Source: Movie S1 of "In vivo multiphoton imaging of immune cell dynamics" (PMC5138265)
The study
A review of multiphoton imaging of immune cells in living tissue. The authors illustrate multicolor imaging with a mouse model of contact dermatitis.

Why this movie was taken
To view two T cell types and two dendritic cell groups together in inflamed skin. Ovalbumin-reactive CD4+ T cells (tdTomato plus EGFP, pink to purple) and CD8+ T cells (tdTomato, red) were transferred into an Xcr1-gfp/+ CD11c-YFP mouse. XCR1+ dendritic cells are light blue, other dendritic cells green; collagen fibers (second harmonic) are white. The mouse was immunized in the flank with ovalbumin plus poly(I:C), injected four days later with ovalbumin in the dorsum of the foot, and imaged there under anesthesia seven days after that. Single panel: projection of ten dermal z-slices, 33–60 µm deep. The recording is stated as 2 h; 121 frames fit one per minute, although the printed clock runs 00:00:00 to 00:02:00. Scale bar 80 µm.

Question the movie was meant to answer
How are these T cells and dendritic cells arranged in the dermis, and how do they move relative to each other over time?

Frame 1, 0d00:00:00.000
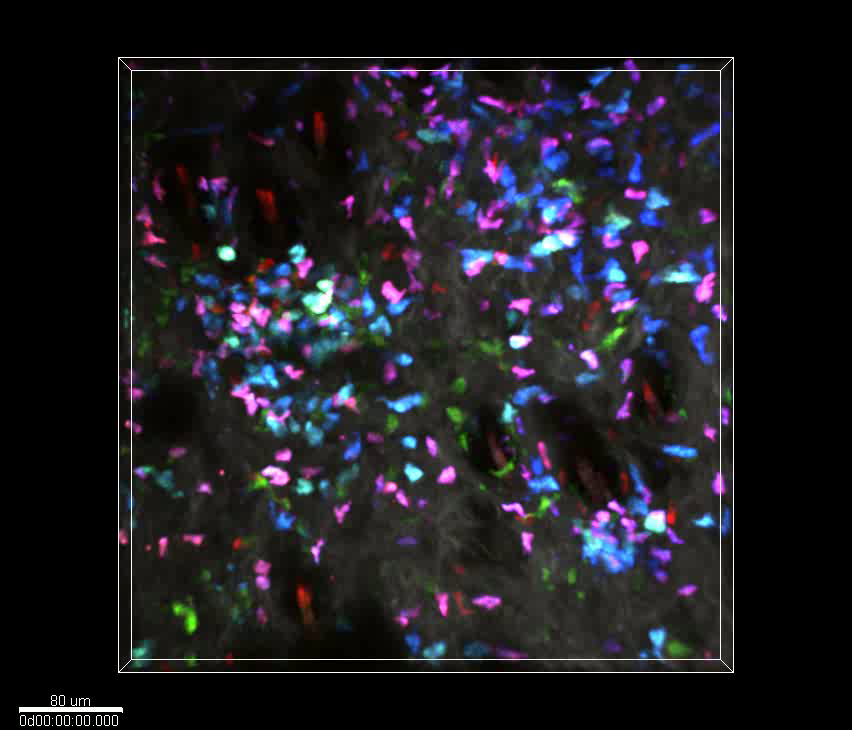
This is inflamed mouse foot dermis seven days after local ovalbumin challenge, where previously primed T cells can meet antigen again on dendritic cells. From other work, effector T cells leave dermal venules and crawl through the collagen, pausing when a dendritic cell shows them their peptide on MHC. XCR1+ dendritic cells specialise in cross-presentation to CD8+ T cells, while many XCR1-negative dendritic cells favour CD4+ cells, though both can present to CD4+ cells. The movie tests whether these partners stay together or keep moving.

The tissue is already heavily infiltrated. CD4+ T cells are abundant and many are elongated or bent, as crawling lymphocytes usually are, although one frame cannot show motion. Identifiable CD8+ cells are far fewer. XCR1+ dendritic cells and CD4+ T cells crowd into a large aggregate, a compact one and a looser field, with other cells scattered between. XCR1-negative dendritic cells are sparser, some lining follicles. Collagen-free oval gaps are probably follicles, and the rod-like tdTomato-channel signal inside them is likely hair autofluorescence rather than CD8+ cells. Both dense groups border such follicles. In other mouse skin, CD4+ cells cluster with antigen-presenting cells around follicles, while transient clusters form around blood vessels after a sensitiser (PMC4866325); vessels are unlabelled here, so either niche is possible. Overlap in this 27 µm projection does not prove contact.

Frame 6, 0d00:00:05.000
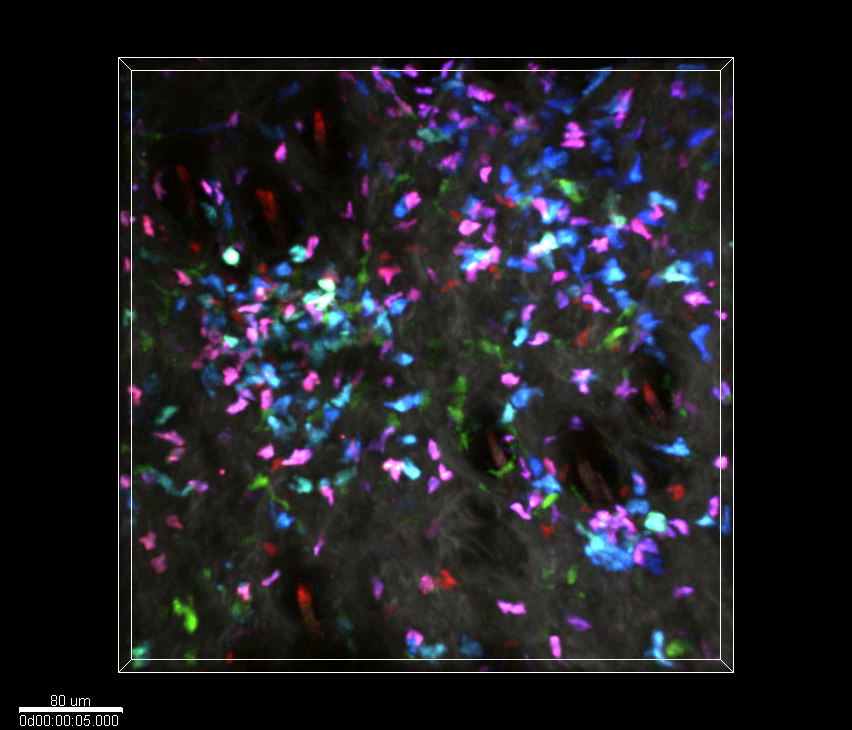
CD4+ T cells are patrolling the dermis while most dendritic cells hold position. Over five one-frame steps, many CD4+ cells crawl and switch between rounded, bent and stretched shapes, as expected of actin-driven amoeboid migration. The clock reads five seconds, but shifts of a cell length or more fit about five minutes, given the several µm/min known for dermal T cells. Some CD8+ cells also move, including one below the main aggregates that shortens and shifts.

XCR1+ dendritic cells and the XCR1-negative cells around follicles form a nearly fixed scaffold, changing mainly in their processes. In the looser field, a CD4+ cell overlapping an XCR1+ cell gradually slides off and leaves it in place, consistent with a brief scanning contact. The compact follicle-side cluster, by contrast, keeps its CD4+ cells, possibly because antigen or chemokine retains them, though individual exchange cannot be excluded. The rods within follicles stay fixed, supporting hair autofluorescence.

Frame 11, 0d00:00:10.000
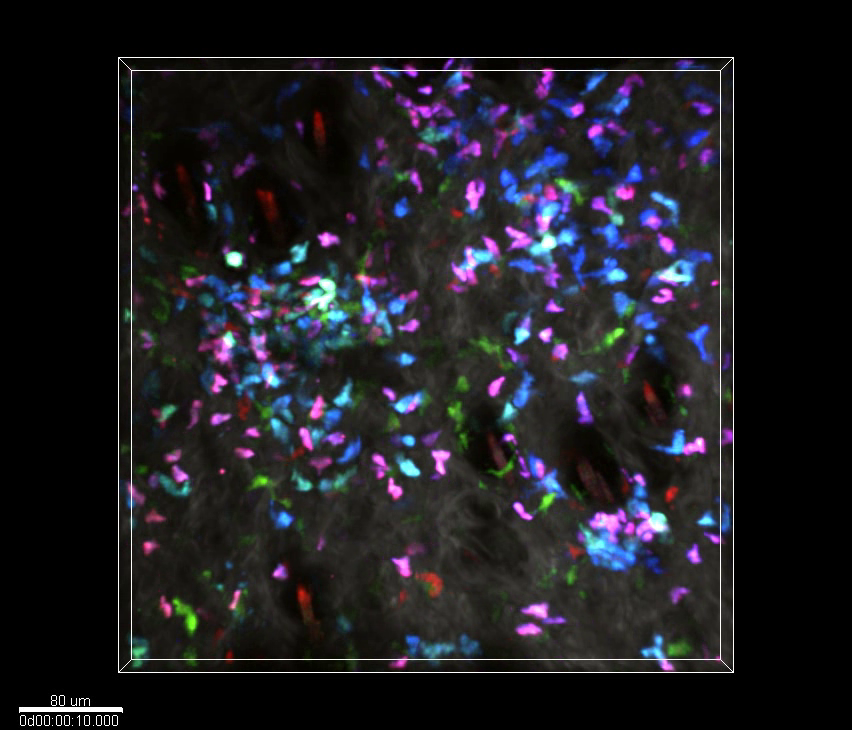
CD4+ T cells continue to turn over on a stable dendritic cell scaffold, but their motility varies. Above the lower-right follicles, CD4+ signal covering an XCR1+ dendritic cell stretches and shifts, exposing that cell still in place with a CD4+ cell now just beyond it. Between the two upper aggregates, another CD4+ cell peels away from its XCR1+ neighbour over several frames. Both fit short scanning contacts. In contrast, one CD4+ cell beside an XCR1+ dendritic cell barely moves, as an antigen stop signal or local adhesion might cause, although overlap cannot establish a synapse.

Around an XCR1+ group in the looser field, CD4+ cells rearrange without dispersing. In the compact follicle-side cluster, they shift to overlap the bright rounded cell at its edge. Local cues may therefore retain the population while individual cells remain mobile. The CD8+ cell near the bottom shifts slightly and curls, suggesting local probing rather than long-range patrol.

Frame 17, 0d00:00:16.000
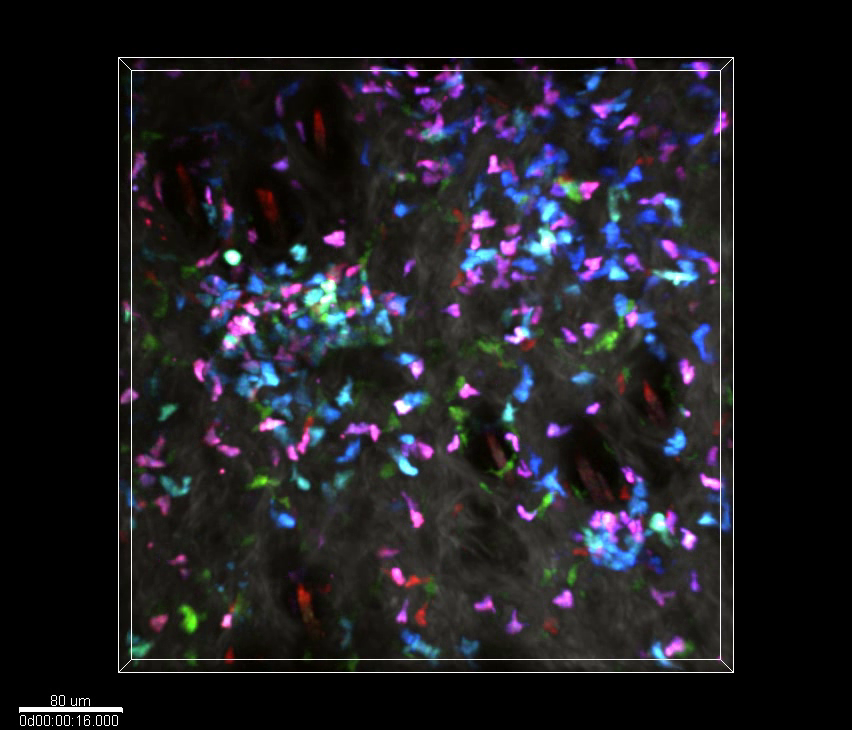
CD4+ T cells are moving from one dendritic cell to another, as expected of serial antigen sampling. Near the top of the looser field, a CD4+ cell leaves the side of an elongated XCR1+ dendritic cell and reaches an XCR1-negative neighbour. It covers roughly 25–30 µm in six steps, or 4–5 µm/min at one frame per minute. Lower in that field, CD4+ cells gather on a stationary XCR1+ dendritic cell until their signal largely covers it, so contacts form as well as break. Adhesion or local chemokine may hold them, but antigen recognition is not shown.

In the compact cluster, CD4+ cells rearrange around XCR1+ cells and uncover the bright rounded cell at its edge, again without dispersing. In the dendritic cell-poor collagen near the bottom, a small CD4+ group spreads apart.

The curled CD8+ signal noted earlier separates into two bodies, so it may have been two overlapping cells rather than one probing cell; division is possible but unproven.

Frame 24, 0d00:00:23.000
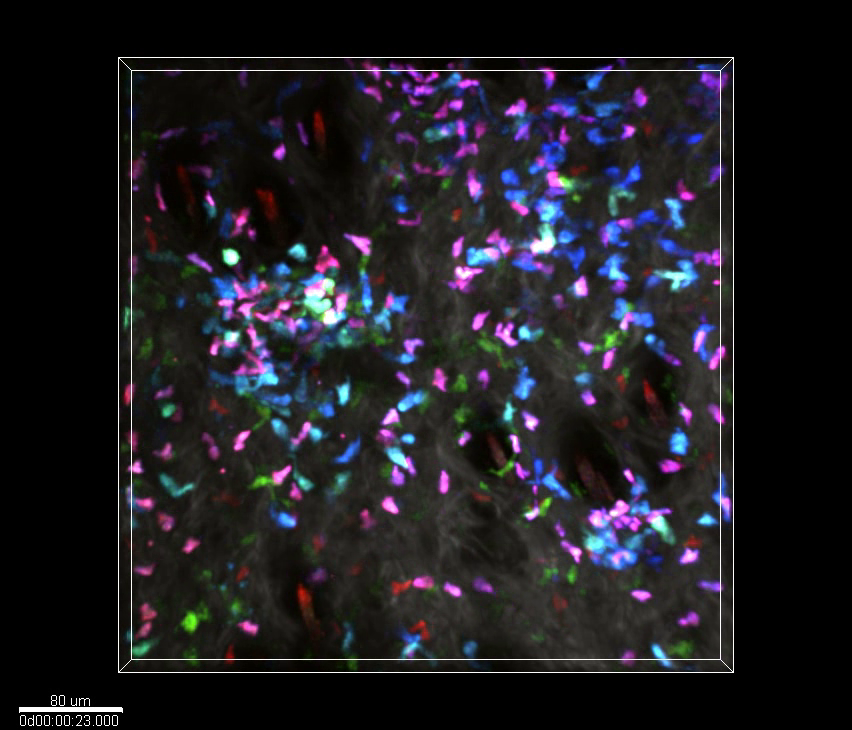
CD4+ T cells keep sampling dendritic cells of both groups in passing, and crossing a dendritic cell looks more common than settling on one. Over seven steps in the upper looser field, a CD4+ cell appears to cross an XCR1-negative dendritic cell from one flank to the other, though a nearby CD4+ cell makes its identity uncertain. Lower down, another aligns along an XCR1-negative dendritic cell and is then seen just beyond it. Nearby, CD4+ cells draped over an XCR1+ cell slide to its side as the XCR1+ cell becomes more compact. Such short contacts may reflect weak or absent stop signals, but antigen recognition is not reported here.

In the compact cluster, CD4+ signal thins over the XCR1+ cells and the bright edge cell stretches. Some CD4+ cells now lie just outside, so its population may exchange with the surrounding dermis.

The two CD8+ bodies near the bottom remain distinct and move farther apart, consistent with independently crawling cells, though division remains unresolved.

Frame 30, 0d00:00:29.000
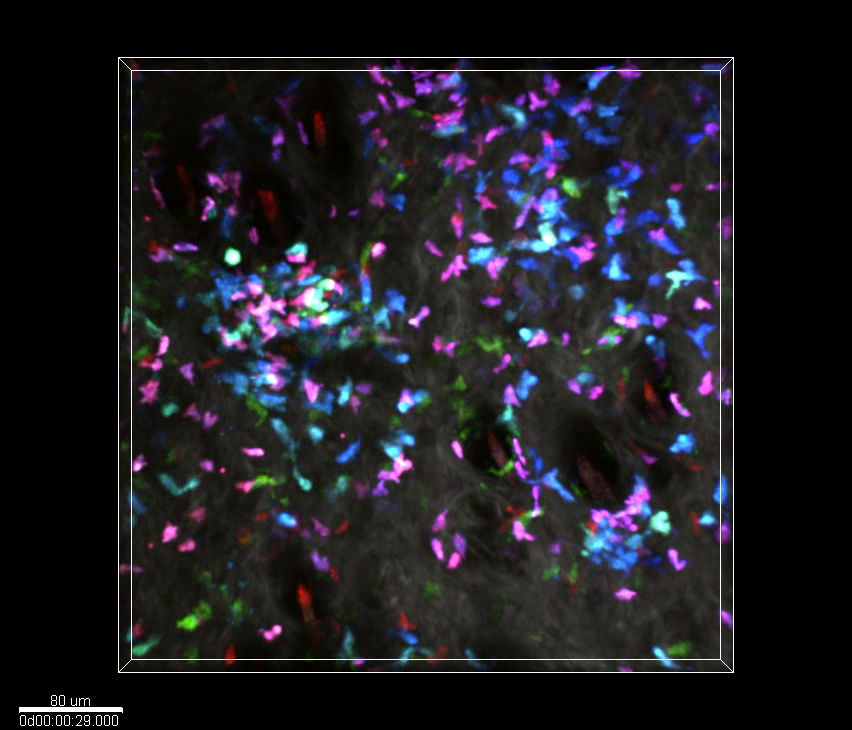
CD4+ T cells continue to sample both dendritic cell groups, and this interval shows the full cycle of arrival, crossing and departure. In the looser field, one CD4+ cell slides off a bright XCR1+ dendritic cell that stays put, moving roughly 25 µm in six steps. Another crosses open collagen to a mixed dendritic cell group, though it becomes hard to separate from a second CD4+ cell there. Just below, CD4+ signal passes from one flank of a stationary XCR1+ cell to the other, then lingers for several frames, perhaps because adhesion or an antigen signal slows it.

In the compact cluster, CD4+ cells concentrate along the follicle-facing edge, exposing XCR1+ cells, while the bright edge cell rounds up again. A few CD4+ cells also gather in collagen with little dendritic cell signal nearby, so crowding alone does not imply antigen presentation.

The upper CD8+ body near the bottom moves toward the lower one's former position, so their separation was not sustained; their identities are now uncertain.

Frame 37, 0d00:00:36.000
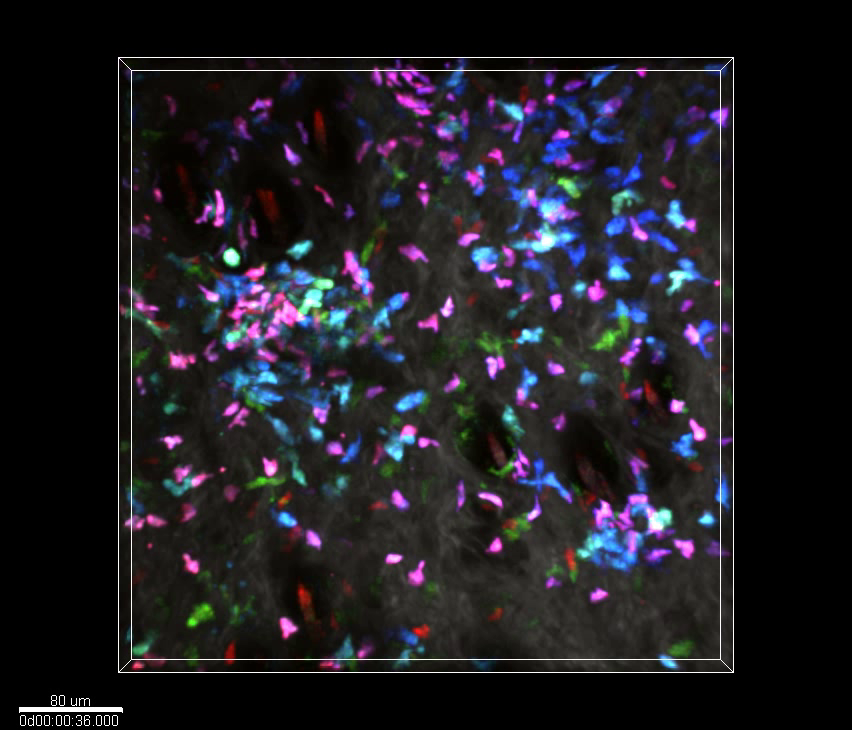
CD4+ T cells keep recycling among dendritic cells, and the large aggregate behaves like the compact cluster: it keeps its CD4+ population while the cells inside rearrange. CD4+ signal clears from the bright dendritic cells in its upper part and from an XCR1+ group in its lower part, while CD4+ cells reach the rod-shaped XCR1+ cell at its margin. Below the aggregate, CD4+ signal passes from the lower flank of a stationary XCR1+ cell across it to the upper flank within about seven steps, another probable brief scan.

In dendritic cell-poor collagen, three CD4+ cells draw together and then scatter. Without dendritic cells nearby, crowding therefore seems short-lived, which fits retention by local adhesion, chemokine or antigen in the clusters, though none is measured here.

An XCR1+ cell beside a follicle spreads its processes without leaving, perhaps enlarging its contact area. CD8+ signal becomes conspicuous beside an XCR1-negative dendritic cell near the compact cluster, but its origin and any contact remain uncertain.

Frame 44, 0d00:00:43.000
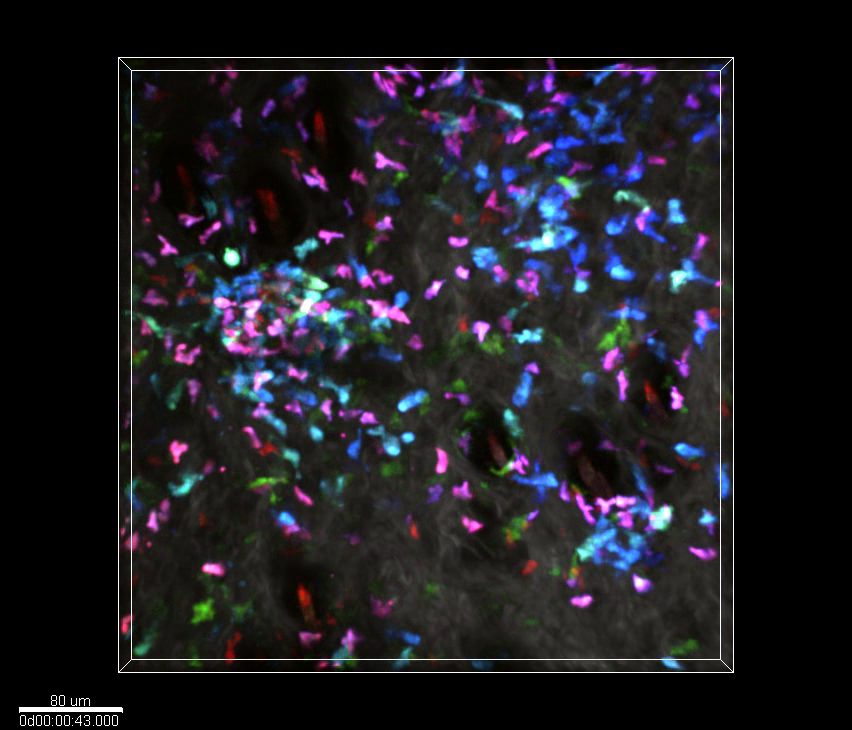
CD4+ T cells keep entering and leaving contacts with dendritic cells that hold their positions. Below the large aggregate, a CD4+ cell slides off a pair of XCR1+ bodies and crawls into open collagen, ending about 30 µm away after seven steps; the XCR1+ pair stays behind. At the aggregate's margin, CD4+ signal along a rod-shaped XCR1+ cell breaks up into separate cells heading different ways. Within the aggregate, CD4+ cells redistribute toward its lower rim but remain numerous. The compact cluster does likewise, keeping a CD4+ band on its follicle-facing edge while others lie just outside.

CD8+ cells can also patrol: one in dendritic cell-poor collagen appears to move about 40 µm toward an XCR1-negative group, roughly 6 µm/min at one frame per minute. The CD8+ signal noted near the compact cluster fades, giving no evidence of stable contact.

The XCR1+ cell that had spread beside a follicle retracts its processes, so dendritic cells probably probe reversibly without migrating.

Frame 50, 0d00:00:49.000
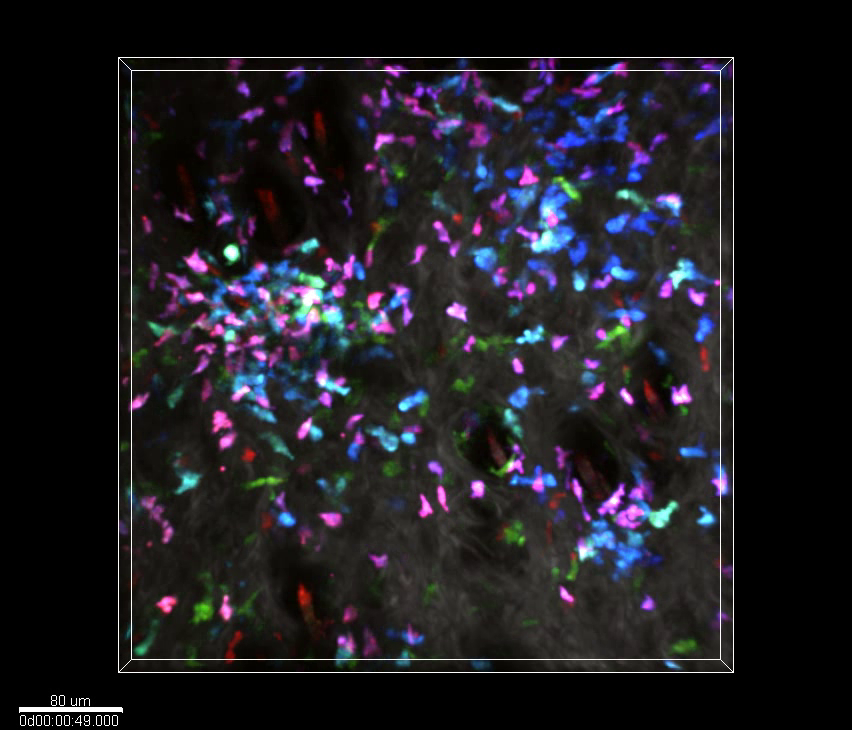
CD4+ T cells are spreading out within the large aggregate even as more accumulate there, so residence looks dynamic. The CD4+ crowd on its lower rim loosens over six steps into separate cells, many now along its outer flank and exposing XCR1+ signal, yet the aggregate's total CD4+ area rises by about a tenth, to roughly half again its starting value. Below it, a CD4+ cell leaves XCR1+ cells and travels roughly 25–30 µm over the last four steps to the side of another XCR1+ dendritic cell, consistent with serial sampling. Another crosses open collagen about 35 µm in six steps, showing sustained crawling without visible dendritic cell contact.

In the compact cluster, the follicle-facing CD4+ band becomes a clump near the bright edge cell, which stretches again. CD4+ signal also newly overlaps the process-bearing XCR1+ cell between two follicles, though contact is unproven.

A CD8+ cell below the aggregate shifts about 15 µm, then rounds up and nearly stops without clear dendritic cell overlap. A pause alone is therefore weak evidence of antigen recognition.

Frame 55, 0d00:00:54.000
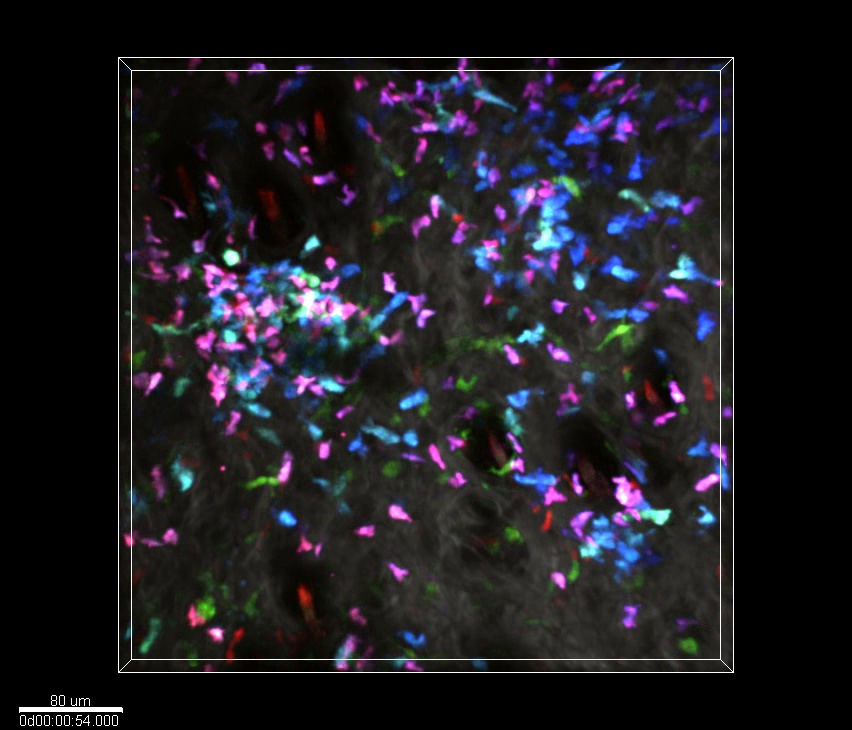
CD4+ T cells are converging on the large aggregate, and the result is a net gain as well as exchange. CD4+ signal there is now about 70% above its starting level, with most of the rise since about minute 30. The looser field has lost roughly 30% over the same time while the whole field barely changes, which fits redistribution, though no track links the two and cells can also change depth. Below the aggregate, a pair of CD4+ cells crawls roughly 30 µm to its lower flank, mostly in the first three of five steps, then slows among the cells there. On the opposite side, CD4+ signal appears to shift from the margin into the bright dendritic cell core, exposing the rod-shaped XCR1+ cell, whose outer end another CD4+ cell then approaches. Chemokine, adhesion or antigen could gather them, but none is measured.

Traffic also runs outward: a CD4+ cell below the aggregate travels about 30 µm to an elongated XCR1-negative dendritic cell and lingers beside it, although another CD4+ cell there blurs its identity.

The CD8+ cell that had paused below the aggregate fades from view, probably leaving the imaged depth, so its stop looks short-lived.

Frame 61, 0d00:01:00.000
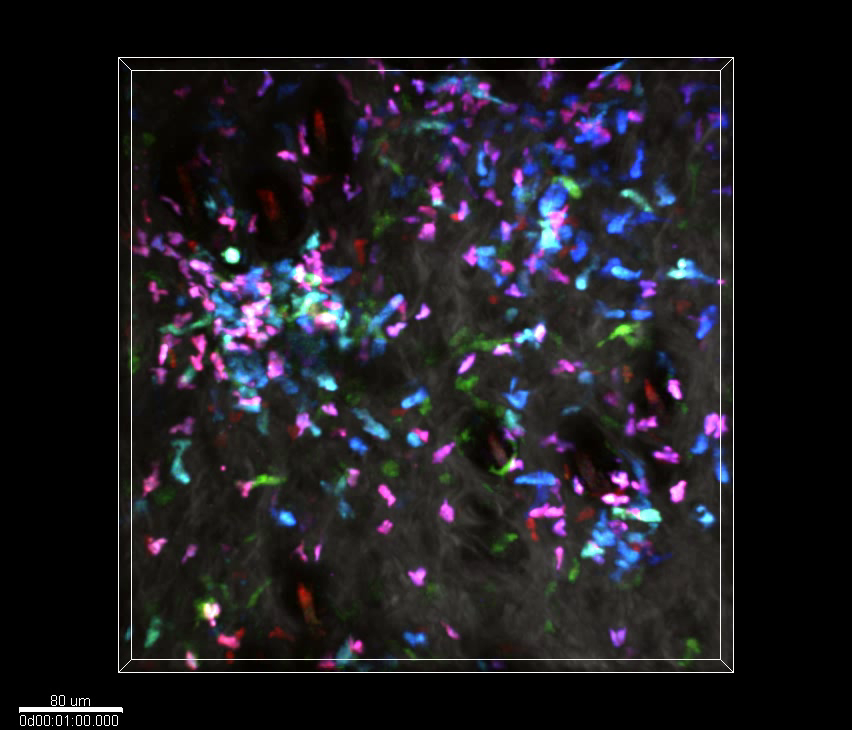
CD4+ T cells can use a dendritic cell as a path as well as a stopping place. The CD4+ cell beside the elongated XCR1-negative dendritic cell below the large aggregate turns onto it and travels end to end, about 30 µm in six steps, without displacing it. Its earlier lingering therefore looks like the start of a scan that lasts minutes, not arrest. Near the lower-left follicle, another CD4+ cell moves onto a stationary XCR1-negative cell and overlaps it.

In the large aggregate, CD4+ cells leave the lower rim, exposing XCR1+ cells, while others collect centrally and at the follicle-facing edge. The compact cluster's CD4+ clump likewise loosens. Both keep CD4+ cells, consistent with local retention cues that do not fix individual positions.

CD8+ cells behave in two ways. One appears to separate from an XCR1-negative dendritic cell between the upper aggregates and shift roughly 20–25 µm into collagen, so its contact looks transient, though its starting overlap is unclear in projection. Another, at the edge of the looser field, has stayed within a few micrometres since about minute 36 without obvious dendritic cell overlap, perhaps held by adhesion or an unlabelled partner.

